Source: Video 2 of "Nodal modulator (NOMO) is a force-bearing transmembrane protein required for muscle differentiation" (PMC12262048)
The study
The authors study NOMO, a transmembrane protein of the endoplasmic reticulum with a large luminal domain, using purified protein, cultured human and mouse cells, and the nematode C. elegans, whose NOMO homolog is nra-4.

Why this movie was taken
It is the nra-4 RNAi condition of a whole-animal motility test; a separate movie (Video 1) shows the control RNAi (empty vector L4440). The worms carry myo-3p::myo-3::gfp, but this is a bright-field recording, so the GFP is not being imaged. They were fed RNAi bacteria for two generations, synchronized by egg laying, and filmed on day 4 of adulthood (Methods: 4-day-old young adults) in M9 liquid after 30 s of acclimation. Usually 5-7 worms were recorded at once. Single panel, Leica M205FA stereo microscope, 7.8x magnification, acquired at 25 frames per second; 400 frames, so about 16 s if none were dropped. No clock, label or scale bar is visible in the first and last frames.

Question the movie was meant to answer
How do worms fed nra-4 RNAi move in liquid, measured as body bends per second, compared with control worms?

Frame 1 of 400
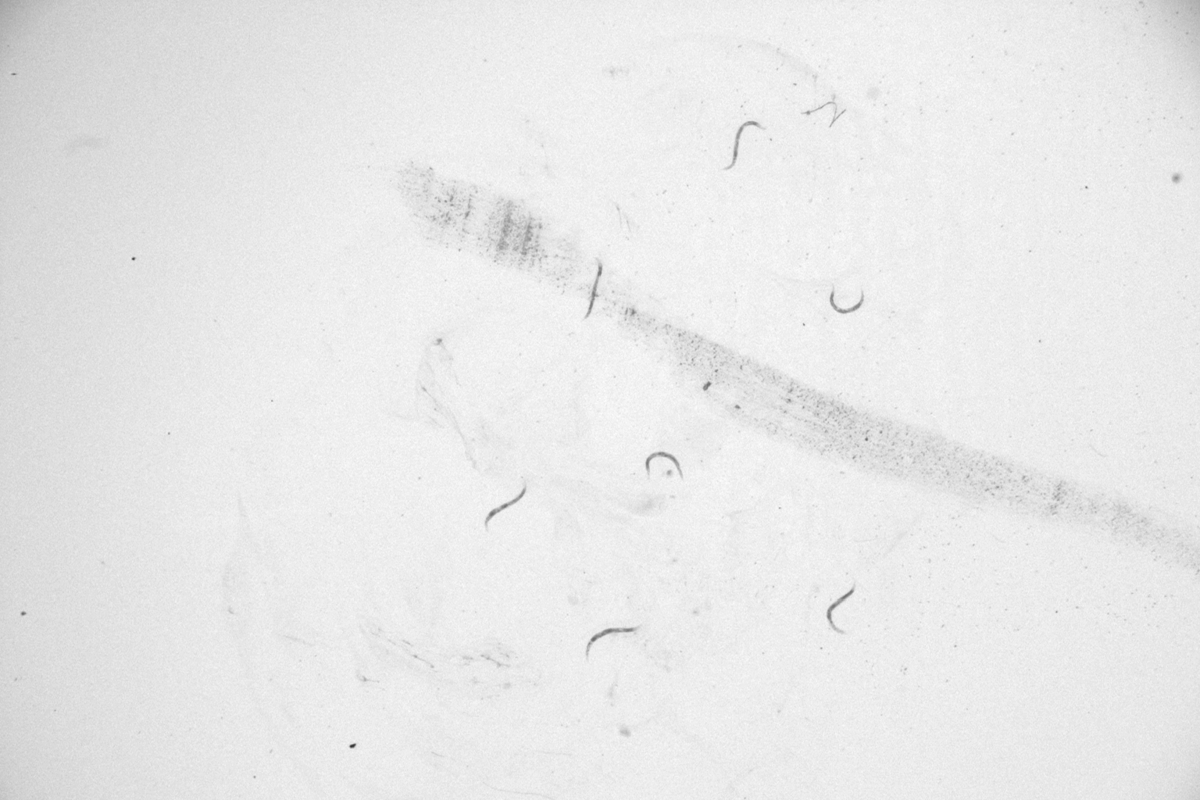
Seven adult *C. elegans* hang in M9 buffer, each a tube driven by four strips of body-wall muscle running head to tail. In a thrashing worm, excitatory cholinergic motor neurons contract muscle on one side while GABAergic neurons relax the other, and alternation between dorsal and ventral sides bends the body against the internal pressure and elastic cuticle. In liquid, healthy adults usually make C-shaped swings at about one to two cycles per second, so bend rate reports on the whole chain from circuit to sarcomere.

Here two generations of RNAi should have depleted NRA-4, the worm NOMO. A large luminal ER protein could matter through the ER/sarcoplasmic reticulum of muscle, or through membrane-protein assembly; earlier worm work linked NRA-4 to nicotinic receptor composition at the neuromuscular junction. Bend rate alone cannot separate these.

At this instant the worms are out of phase with one another: two hold deep, single-sided C-bends, one is nearly straight, and the others show hooked or shallow S-shapes. Their muscle can therefore hold strong curvature, and no animal looks rigidly coiled or uniformly limp. A single frame cannot show whether these postures are moving, so rate, and any deficit relative to control, remains open.

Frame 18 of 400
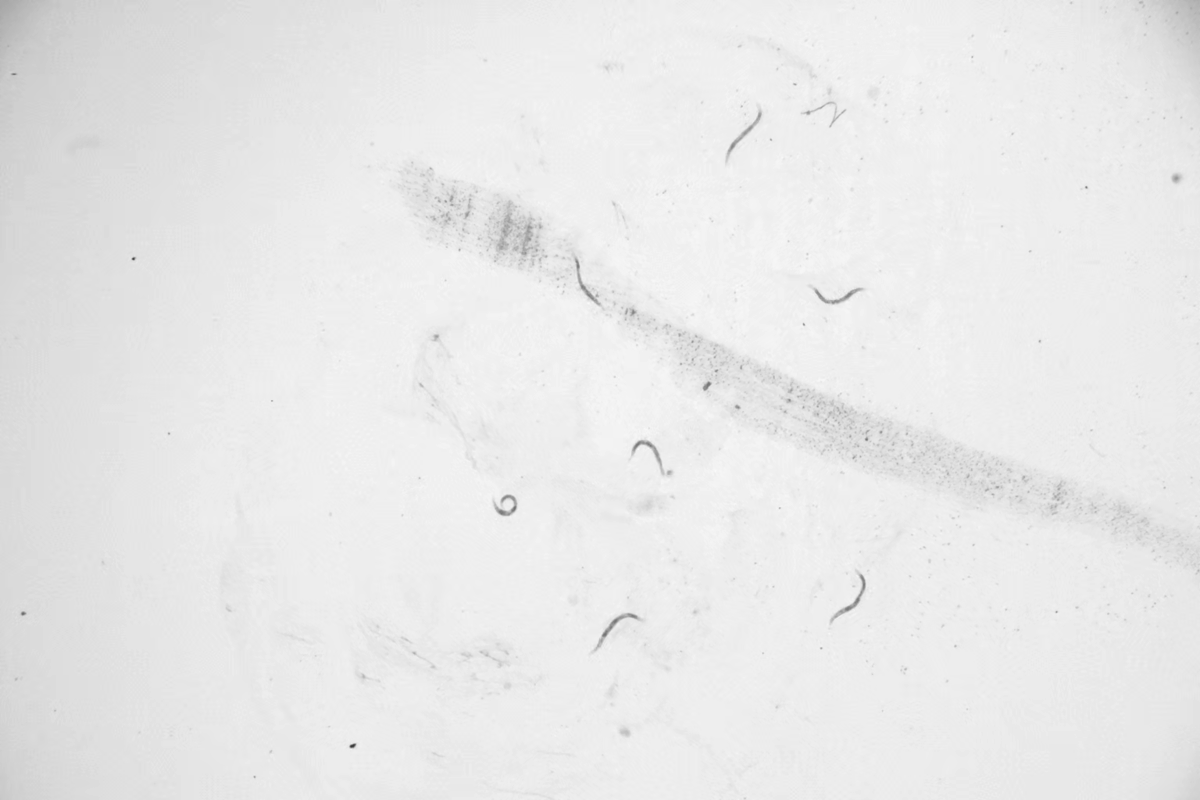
Six of the seven worms are thrashing, so after nra-4 RNAi their motor circuit can still switch contraction between opposite body-wall muscle strips. The central worm opens its C-bend, curves the other way and returns to the first side within about 0.7 s (near 1.4 full cycles per second); the lower-right worm completes similar cycles in about 0.4-0.5 s (2-2.5 per second), although one or two cycles are too few for a reliable rate. The lowest worm alternates shallower bends fastest, every 0.36-0.4 s.

The seventh worm, at left, behaves differently: it goes from a shallow S to a C, then winds into a ring by about 0.3 s and stays coiled. Muscle along one side is probably staying contracted without the opposite side taking over. Weak cross-inhibition or altered cholinergic drive could do this, but swimming worms also curl up occasionally, so one coil does not establish an nra-4 effect. Its muscle clearly shortens strongly; what has paused is alternation.

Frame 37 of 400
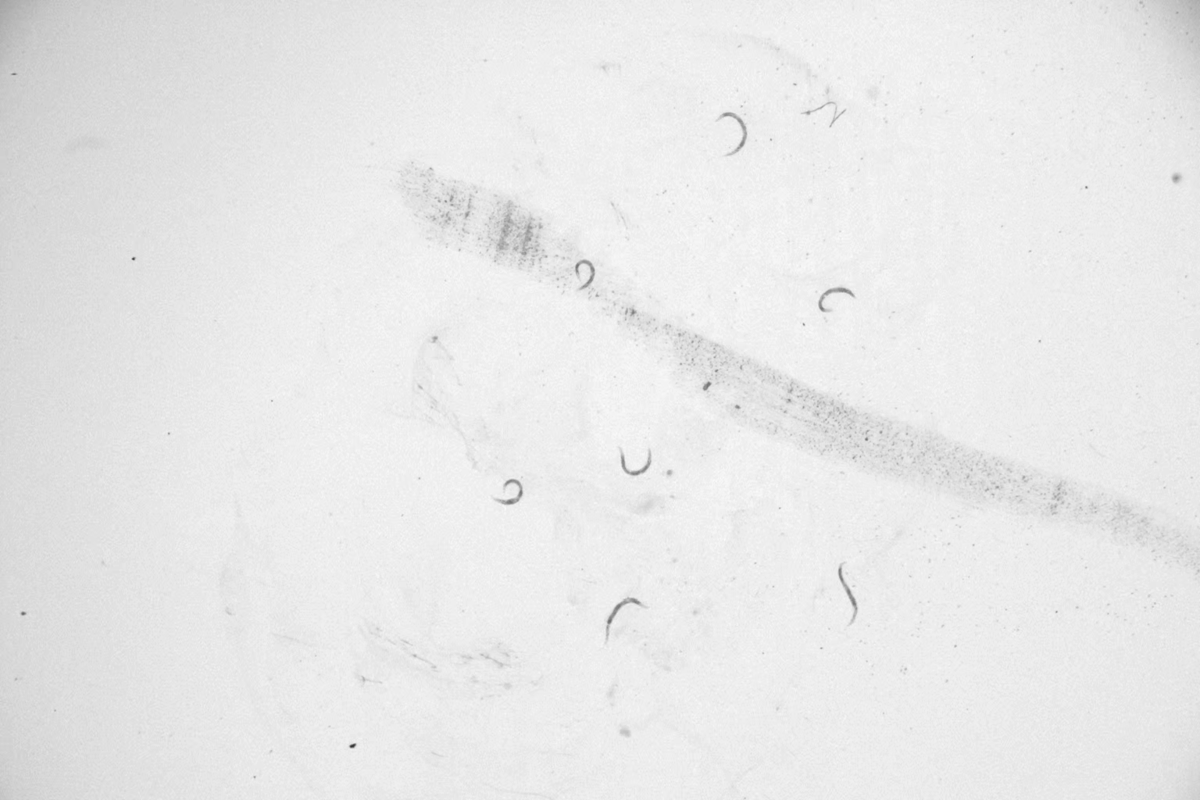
All seven worms are now moving, so the left-hand coil was a brief pause in alternation, not a locked contraction. That worm holds its ring for at least 0.1 s more, springs open to a shallow S, then rolls up again within about 0.5 s, apparently toward the same side. Its muscle can evidently relax, and a bias in dorsal-ventral drive is more likely than failed relaxation, though I am guessing. The worm beside the dark band also curls tightly and keeps that posture for roughly 0.2 s, and the uppermost worm nearly closes into a ring before straightening and bending again.

Rhythm elsewhere is brisk: the central worm returns to the same bend after about 0.44 s (near 2.3 cycles per second), and the lowest completes two shallow cycles in about 0.76 s (about 2.6 per second). The body-wall muscle of these two therefore keeps contracting and relaxing quickly after nra-4 RNAi. Whether curling is excessive, or the rate altered, needs the control movie.

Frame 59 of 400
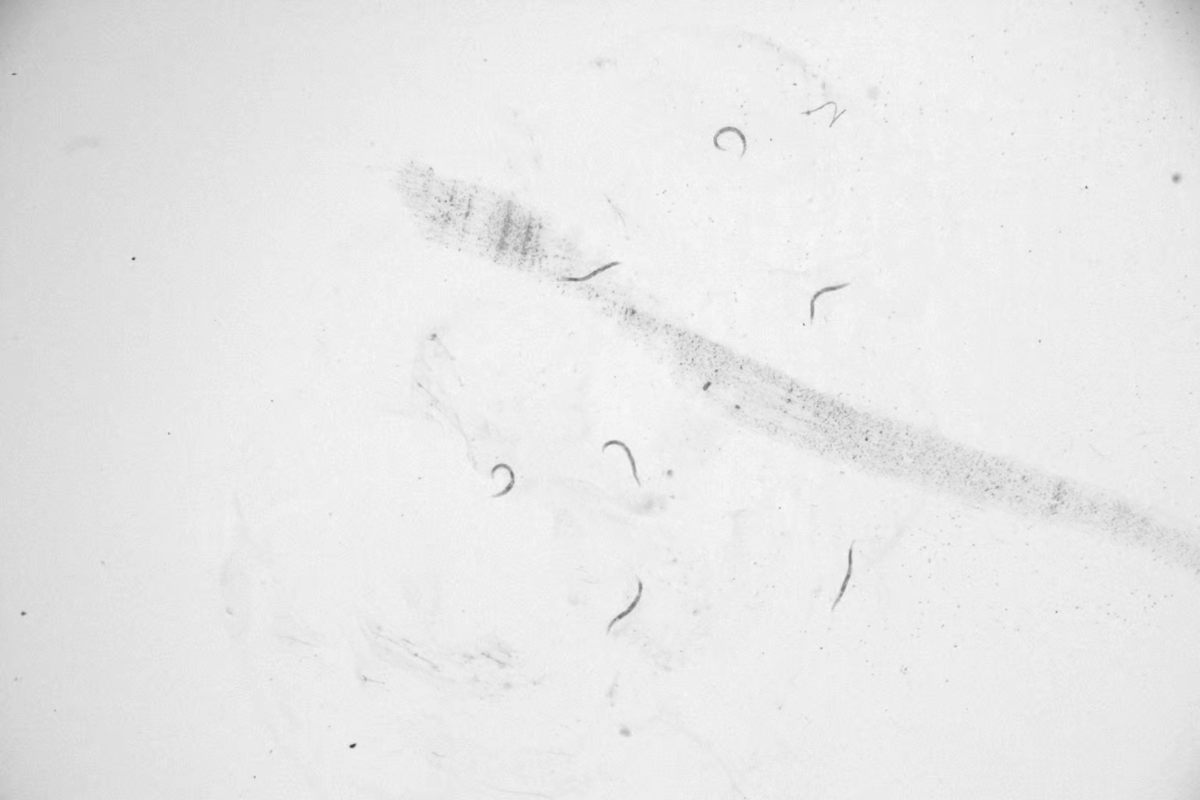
The worms now divide roughly by how evenly they alternate between body-wall muscle sides. The lowest worm repeats each bend about every 0.4 s (2.5 cycles per second) and the lower-right one about every 0.45-0.5 s (near 2), so their motor circuit and muscle keep a fast rhythm; the central worm also alternates, at 0.5-0.75 s per cycle.

The left and uppermost worms curl into a tight ring, spring open, bend the other way and curl again, about 0.7-0.75 s per cycle. The uppermost worm's counter-bend is barely there, but the left worm makes a clear opposite hook. The opposite muscle therefore does engage, supporting unequal drive over a failure to relax; deep curls may also simply take longer to complete. The worm beside the dark band half-opens and recurls toward the same side before unrolling into a shallow S, with no clear opposite bend between the curls.

Such one-sidedness could come from altered acetylcholine receptor signalling, but turning behaviour is an equally plausible guess. Because tight curling costs cycles, it could lower an average bend rate even where muscle contracts well.

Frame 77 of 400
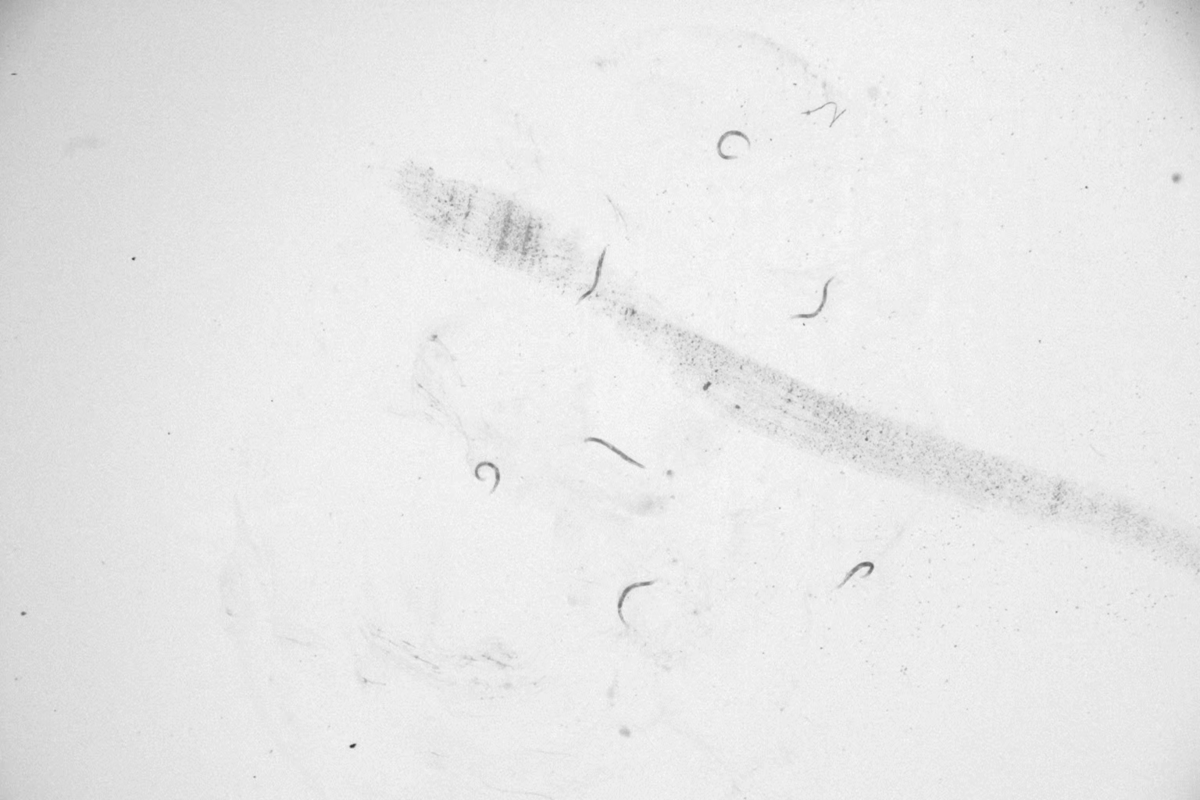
The motor circuit keeps all seven worms cycling, and one-sided bending now appears partly linked to turning. The lower-right worm hooks deeply, straightens, makes only a shallow S and hooks again on the same side after about 0.6 s, so my grouping of it with the even alternators does not hold here. Its body axis swings round as it does so. The worm by the dark band likewise stays curled for roughly 0.35-0.4 s and unrolls facing a new way. A curl that redirects the body fits steering better than muscle that cannot relax, though altered transmission could still bias it.

The left worm makes an opposite hook before coiling again, deeper than its earlier counter-bends, which weakens the idea that its opposing muscle is poorly driven. The lowest worm repeats each bend every 0.4 s, near 2.5 cycles per second, and the central worm keeps near 2. Fast muscle contraction and relaxation therefore persist in at least some animals.

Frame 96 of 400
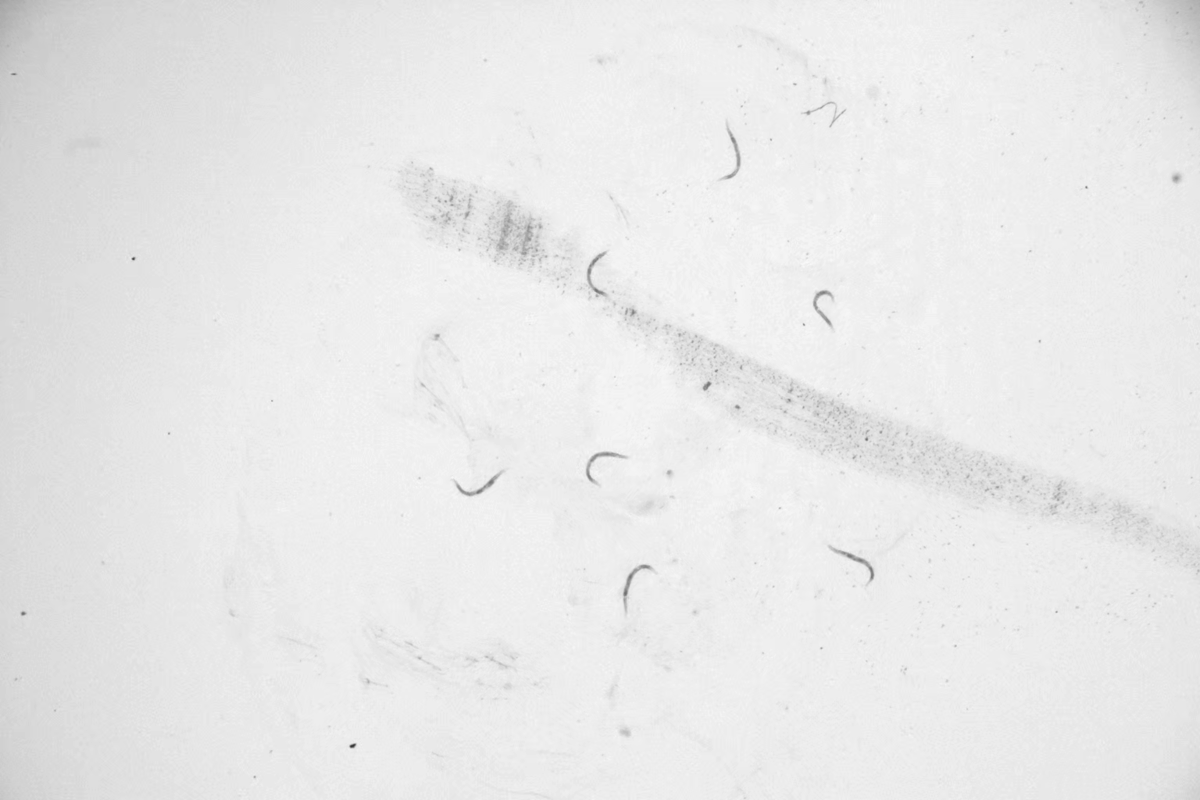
The motor circuit is switching between curling and even alternation within single animals, which makes fixed differences between worms less likely. The uppermost worm leaves its near-ring and then bends one way, the other, and back in about 0.45 s (near 2.2 cycles per second), with much shallower curves. Its body-wall muscles on both sides can therefore take over quickly, so my description of it as mainly one-sided does not hold here. The lower-right worm also unfolds from its hook, swings its body round and then bends clearly both ways.

Curling also appears elsewhere. The worm beyond the band winds up and stays in a nearly or fully closed ring for about 0.4 s before opening into a hook. The central worm nearly closes too, but unwinds at once, bends the other way and returns to the same side in about 0.45 s. The left worm stays coiled for about 0.5 s before it opens and curves anew, losing at least one typical cycle. The lowest worm, bending shallowly, keeps about 2.4 cycles per second. A deep curl therefore costs a cycle mainly when the posture is held.

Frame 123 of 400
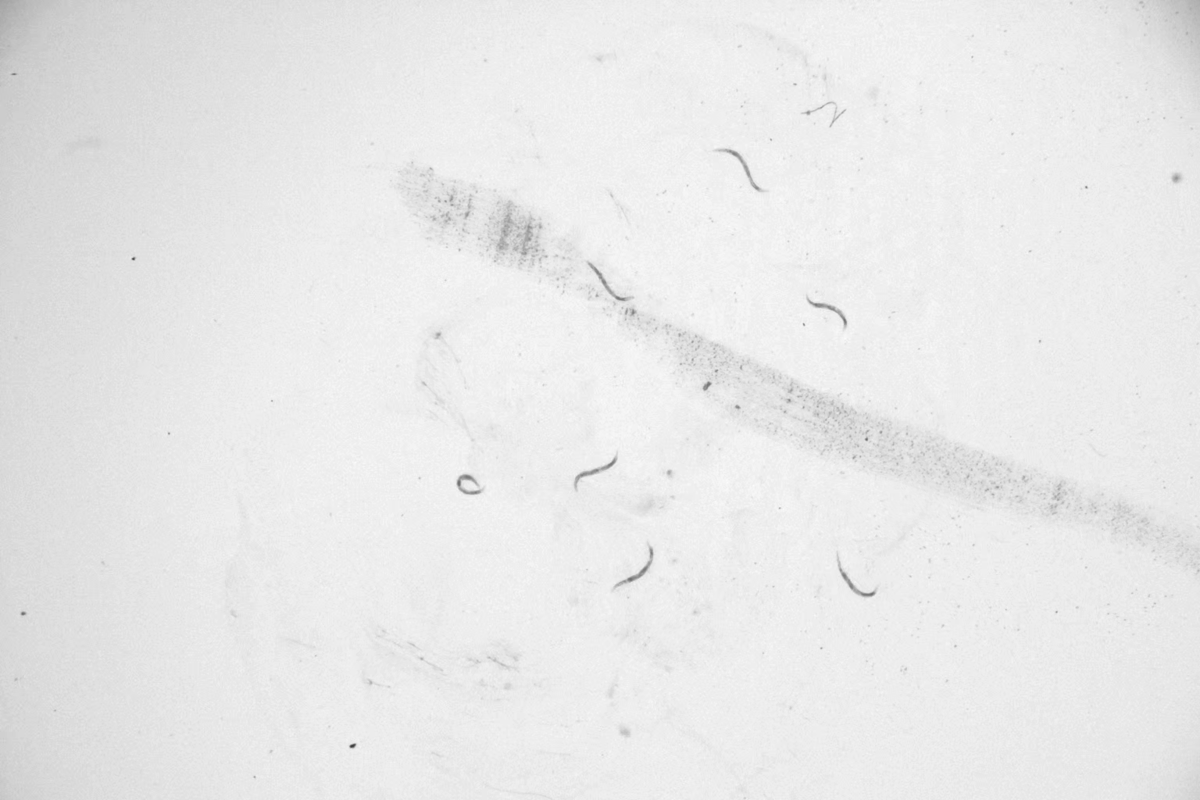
The motor circuit keeps six worms alternating, while the left worm again stops partway: it bends shallowly one way, hooks the other, then winds into a ring that stays closed for at least 0.7 s. This is its longest pause so far. Because an opposite bend comes just before it, both muscle sides can be driven, and the arrest is probably in the command to switch sides, though slow muscle release in this animal is not excluded.

The central worm nearly closes into a ring, straightens, closes again about 0.56 s later and opens to a shallow S within 0.16 s. Tight curling therefore does not by itself slow its muscle's release or force a long pause.

The uppermost worm and the one lying over the dark band bend clearly both ways at about 2 cycles per second, and the lowest at roughly 2.2-2.5. Any lowered average could thus come from intermittent pauses rather than uniformly weak muscle; attributing them to nra-4 RNAi still requires the control.

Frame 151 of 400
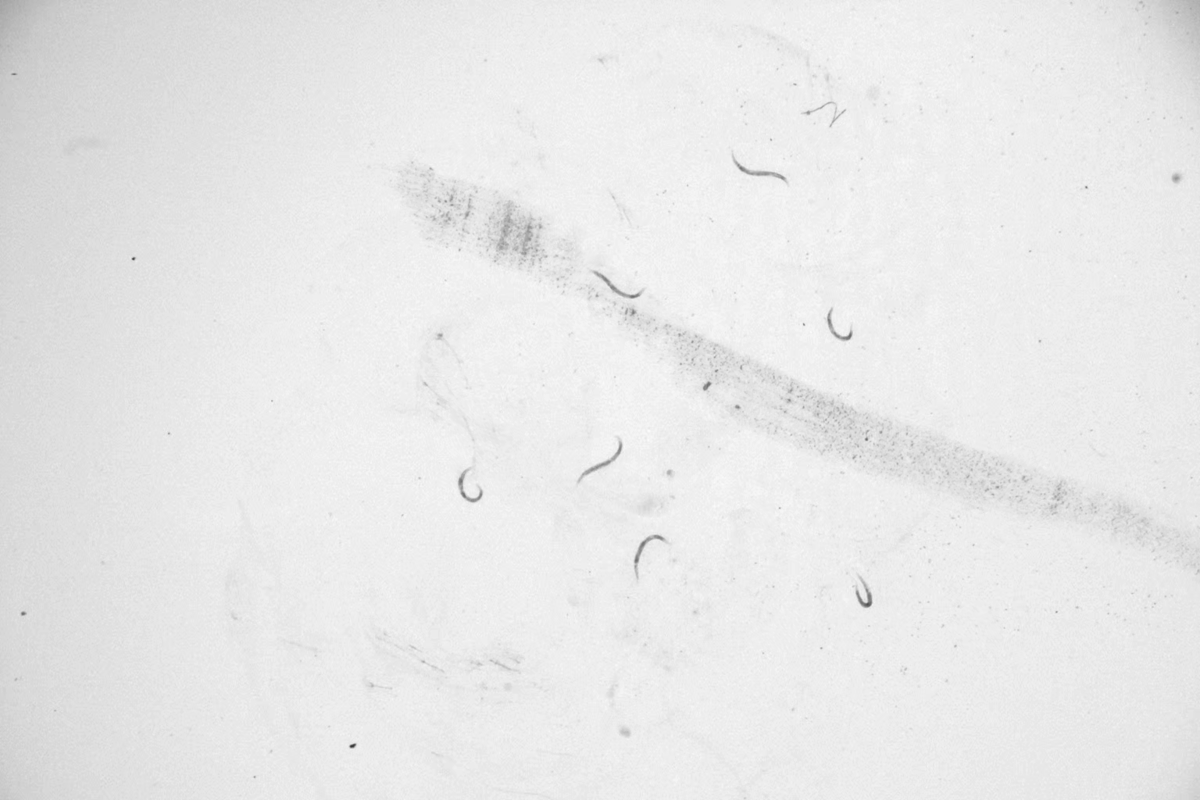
The motor circuit releases the left worm from its long coil. Within about 0.2 s its body opens to a shallow S, so the contracted muscle lets go at normal-looking speed. This weakens the slow-release explanation I left open last time; a paused command to switch sides remains the likelier guess. The worm then hooks deeply to one side, straightens and curls just as deeply to the other about 0.5 s later, with only a brief hold so far, so both muscle sides are strongly driven.

The lower-right worm winds into a ring, straightens along a clearly rotated body axis and then folds into a hairpin, again consistent with curling as a turn. The worm on the far side of the band keeps only shallow bends for most of the interval before a deep C, so bend depth also varies within an animal.

The uppermost worm alternates sides evenly at about 2.2 cycles per second, and the one lying over the band at about 1.8. Fast switching after nra-4 RNAi therefore persists alongside irregular, curl-prone swimming.

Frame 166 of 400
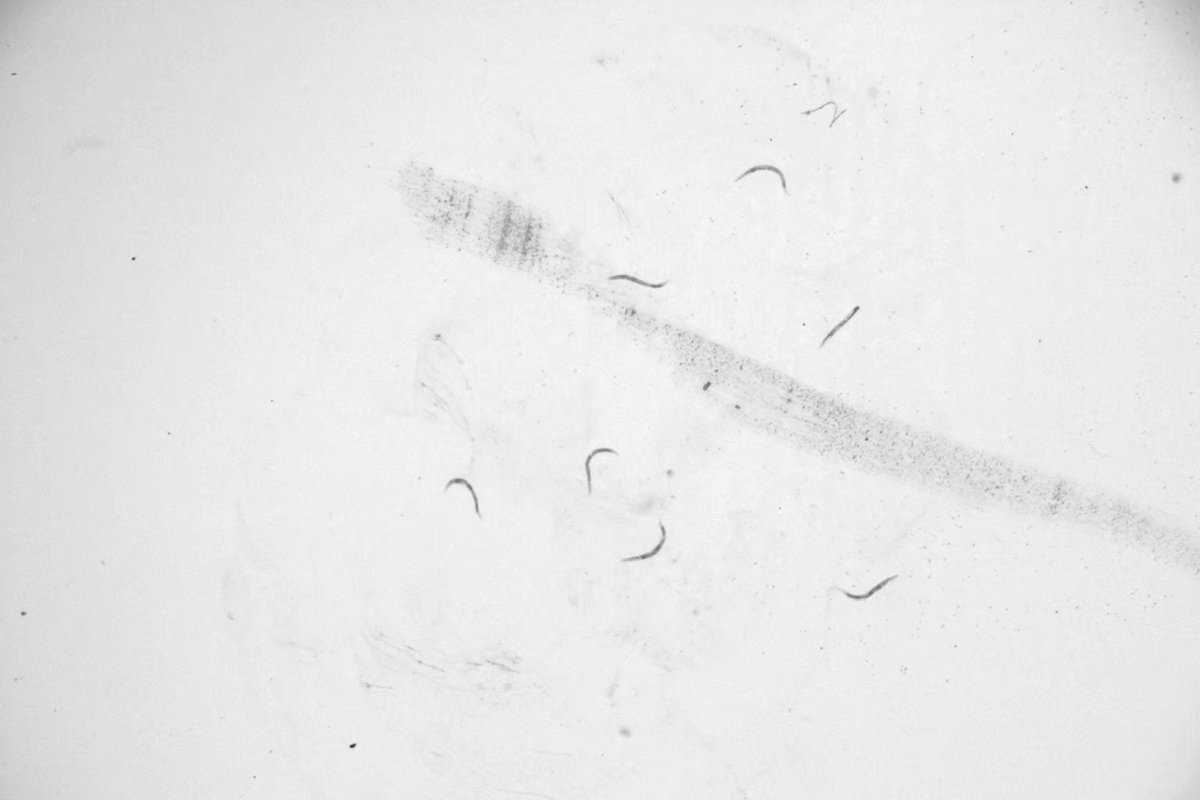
The motor circuit now alternates in all seven worms, and none holds a long coil through this 0.6 s. The left worm opens its curl within about 0.2 s, passes through an S and hooks the opposite way, so the command to switch sides, which I guessed was failing during its coils, is working. The worm beyond the band closes nearly into a ring, opens to an S within 0.12 s and then bends its upper part the other way; the central worm likewise goes from near-ring to opposite C.

Such quick opening requires the shortened muscle to lose force fast, which in worm muscle depends largely on calcium being pumped back into the sarcoplasmic reticulum. NRA-4 depletion has therefore probably not grossly blocked that step, although opposing muscle and cuticle recoil also help uncurl the body.

The uppermost and lowest worms repeat a bend after about 0.42-0.44 s (near 2.3 cycles per second). The lower-right worm unfolds its hairpin onto a new axis, again consistent with turning.

